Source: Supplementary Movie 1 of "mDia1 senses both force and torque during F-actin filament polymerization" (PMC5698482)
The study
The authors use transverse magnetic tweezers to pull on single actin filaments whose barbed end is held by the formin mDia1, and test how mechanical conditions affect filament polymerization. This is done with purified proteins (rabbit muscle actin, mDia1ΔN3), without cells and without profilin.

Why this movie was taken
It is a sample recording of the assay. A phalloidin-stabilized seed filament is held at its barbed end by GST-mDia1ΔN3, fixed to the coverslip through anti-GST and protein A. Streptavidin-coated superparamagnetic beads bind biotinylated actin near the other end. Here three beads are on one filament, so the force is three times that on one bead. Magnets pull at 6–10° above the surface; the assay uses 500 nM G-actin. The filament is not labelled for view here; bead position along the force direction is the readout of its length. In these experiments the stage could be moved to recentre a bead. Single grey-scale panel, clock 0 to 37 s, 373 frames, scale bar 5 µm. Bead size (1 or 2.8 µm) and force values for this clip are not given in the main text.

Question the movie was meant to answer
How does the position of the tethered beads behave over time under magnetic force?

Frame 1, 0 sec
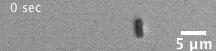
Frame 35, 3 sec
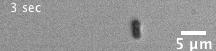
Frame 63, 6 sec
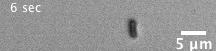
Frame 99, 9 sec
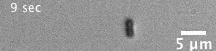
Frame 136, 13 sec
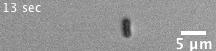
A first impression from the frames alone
The beads creep about 8.7 µm without the defocus that a similar free run produces, so the tether may not have lengthened that much. Frames: the bead cores look similarly dark and sharp from frame 1 to about 354, over roughly 8.7 µm of creep. After release they become clearly paler and open-cored by frames 357-358, after about 10-15 µm. Geometry: a taut tether lengthening by 8.7 µm at 6-10° should lift the beads by about 0.9-1.5 µm. That is close to the 1.0-1.8 µm expected by frame 357, where the change is obvious. Inference: the creep was probably flatter than the pull. That fits an attachment sliding along the glass (for example GST-formin rebinding from antibody to antibody), or beads dragged while weakly touching the coating, better than 8.7 µm of pure FH2 insertion. The earlier notes treated lift only over single intervals, where it is too small to see. Refocusing, or a real pulling angle lower than stated, could hide the lift.

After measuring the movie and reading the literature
Tethered beads creep forward without visibly rising
In one movie, three magnetic beads pulled on one actin filament moved almost 9 micrometres with hardly any of the focus change that appears over a similar distance once they break free, so either they did not climb off the glass as expected or the microscope did not register the climb.

First, what is missing: height was never measured. There is no z-stack and no pulling angle for this tether, and the case is one tether with one release in one movie. The other two movies creep too little to test it.

If a filament held at the glass grows while its beads are pulled slightly upward, the beads must climb. The paper relies on this: a 6-10° pull is meant to increase bead-surface separation as the filament elongates, on the basis of freely drifting beads that rose 5-8 µm per 50 µm.

The first reader saw the beads keep their focus while tethered and turn pale once free. The pixels agree. Over 8.7 µm of creep core darkness stays near 93, then falls to 88.7, 82.5, 73.6 and 63.3 in four free frames. A test open to any image change gives 1.35 grey levels at 8.5 µm before release, against 5.1 and 10.1 after 5.9 and 10.1 µm free. Creep is not perfectly flat: the residual grows with distance and the core pales by 0.1-0.26 per µm, about 5-13% of the free-run slope. Motion blur contributes to the free run but cannot open the bead cores. Static rings keep their contrast, against refocusing if they lie on the glass.

That the beads did not rise at the nominal angle is likely but not proved; the optics could be insensitive below the release height, and the accelerating free-run change leaves room for that. If they did not rise, two readings remain. In the duller one the chain rubs along the glass at a shallower real angle while the filament grows; at 3° a 1-µm bead would not lift until the tether is about 10 µm long (geometry). Such friction is already described for lateral tweezers. In the other, the attachment slides and the tether stays short. Movie 1's sideways fluctuations fit a constant length better than growth, but that ruler failed in two of two control movies, so it does not count as support. Against sliding, movement stopped on G-actin washout, though phalloidin was added, and tethers with formin on the bead run at similar speeds.

Supplementary Fig. 5 plots this movie in x only, and the Discussion treats sliding of actin on beads but not of the formin attachment on glass. I confirm the observation, rate 'flatter than the pull' as likely, and cannot tell lengthening from sliding.

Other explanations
1. Optics hide the lift (best focus near the release height with an insensitive range below, or slow refocusing): about 30%. FOR: the free-run projection accelerates, 22 then 132 at 2.4 and 5.9 µm, as near best focus. AGAINST: a symmetric focus curve predicts a change below focus that no image direction shows; static rings do not change contrast, but they may be in the optics. Not excluded.
2. Attachment slides on the glass, or the bead on the filament, so the tether stayed short: about 18%. FOR: Movie 1 transverse variance fits a constant 3 µm (3.0±0.3, 3.0±0.6 µm); high/low ratio 0.45 against 0.46-0.53 simulated for constant length and 0.70-0.99 for growth from 2-8 µm (P 0-0.04). Speed/force is similar in both phases (0.066, 0.074 µm/s/pN, my arithmetic). AGAINST: the same ruler failed in 2 of 2 control movies (Movie 2 2.5 then 7.4 µm, Movie 3 3.5 then 8-11 µm, where geometry says about 7-10 and 5 µm); within the high-force part apparent length rose 2.4±0.9 to 3.4±0.2; MSD at 1 s gives about 4.3 then 5.8 µm (my arithmetic); within the low-force part the late/early ratio 0.89 lies inside or just below the growth models' ranges. Movement stopped on G-actin washout (Fig. 2b), though with phalloidin. Formin-on-bead tethers show similar fast rates (Fig. 4).
3. Free-run paling is only motion blur: about 7%. Blur explains part but not the open core.

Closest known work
PMC5831119 (opened at passages), nearest: lateral magnetic tweezers on DNA. Same: laterally pulled 1-µm beads can rub the cover glass, which damps fluctuations and biases readout; z is tracked. Differs: DNA, no formin, no growing tether. What is left as new is only that one formin-actin sample movie shows creep without the focus change of its own free run.
PMC5698482 (source, opened): same assay; reports x only and assumes lift.
PMC5969902 (opened at passages): formin processivity under tension by microfluidics; cites Yu et al. 2017 as consistent with stair-stepping; no question about bead height or anchor sliding in the passages read.
PMC5614989, PMC6206022, PMC4660045 (search abstracts only): other formin or tweezers-calibration work, not tests of this point.

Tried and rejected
- Uncorrected creep trends (core +0.26/µm, halo -0.35/µm) were largely the illumination gradient; after correction they shrank, and the core trend changed sign.
- A first template tracker gave inflated lateral noise (lag-1 MSD 0.02 µm²); its tether lengths are discarded. The replacement agreed with the centroid (r 0.99), a two-halves covariance and a simulation (error 0.03 px).
- Transverse fluctuation as a ruler for tether length: favours constant length in Movie 1 but fails in both control movies, so it is not used as support.
- First threshold mask failed on frames 357-358; fixed windows used afterwards.
- Chain tilt changes by about 1.4° near the force step; regressed out.
- Literature searches found no critique of this assay or of formin-anchor sliding; absence in this index proves little.

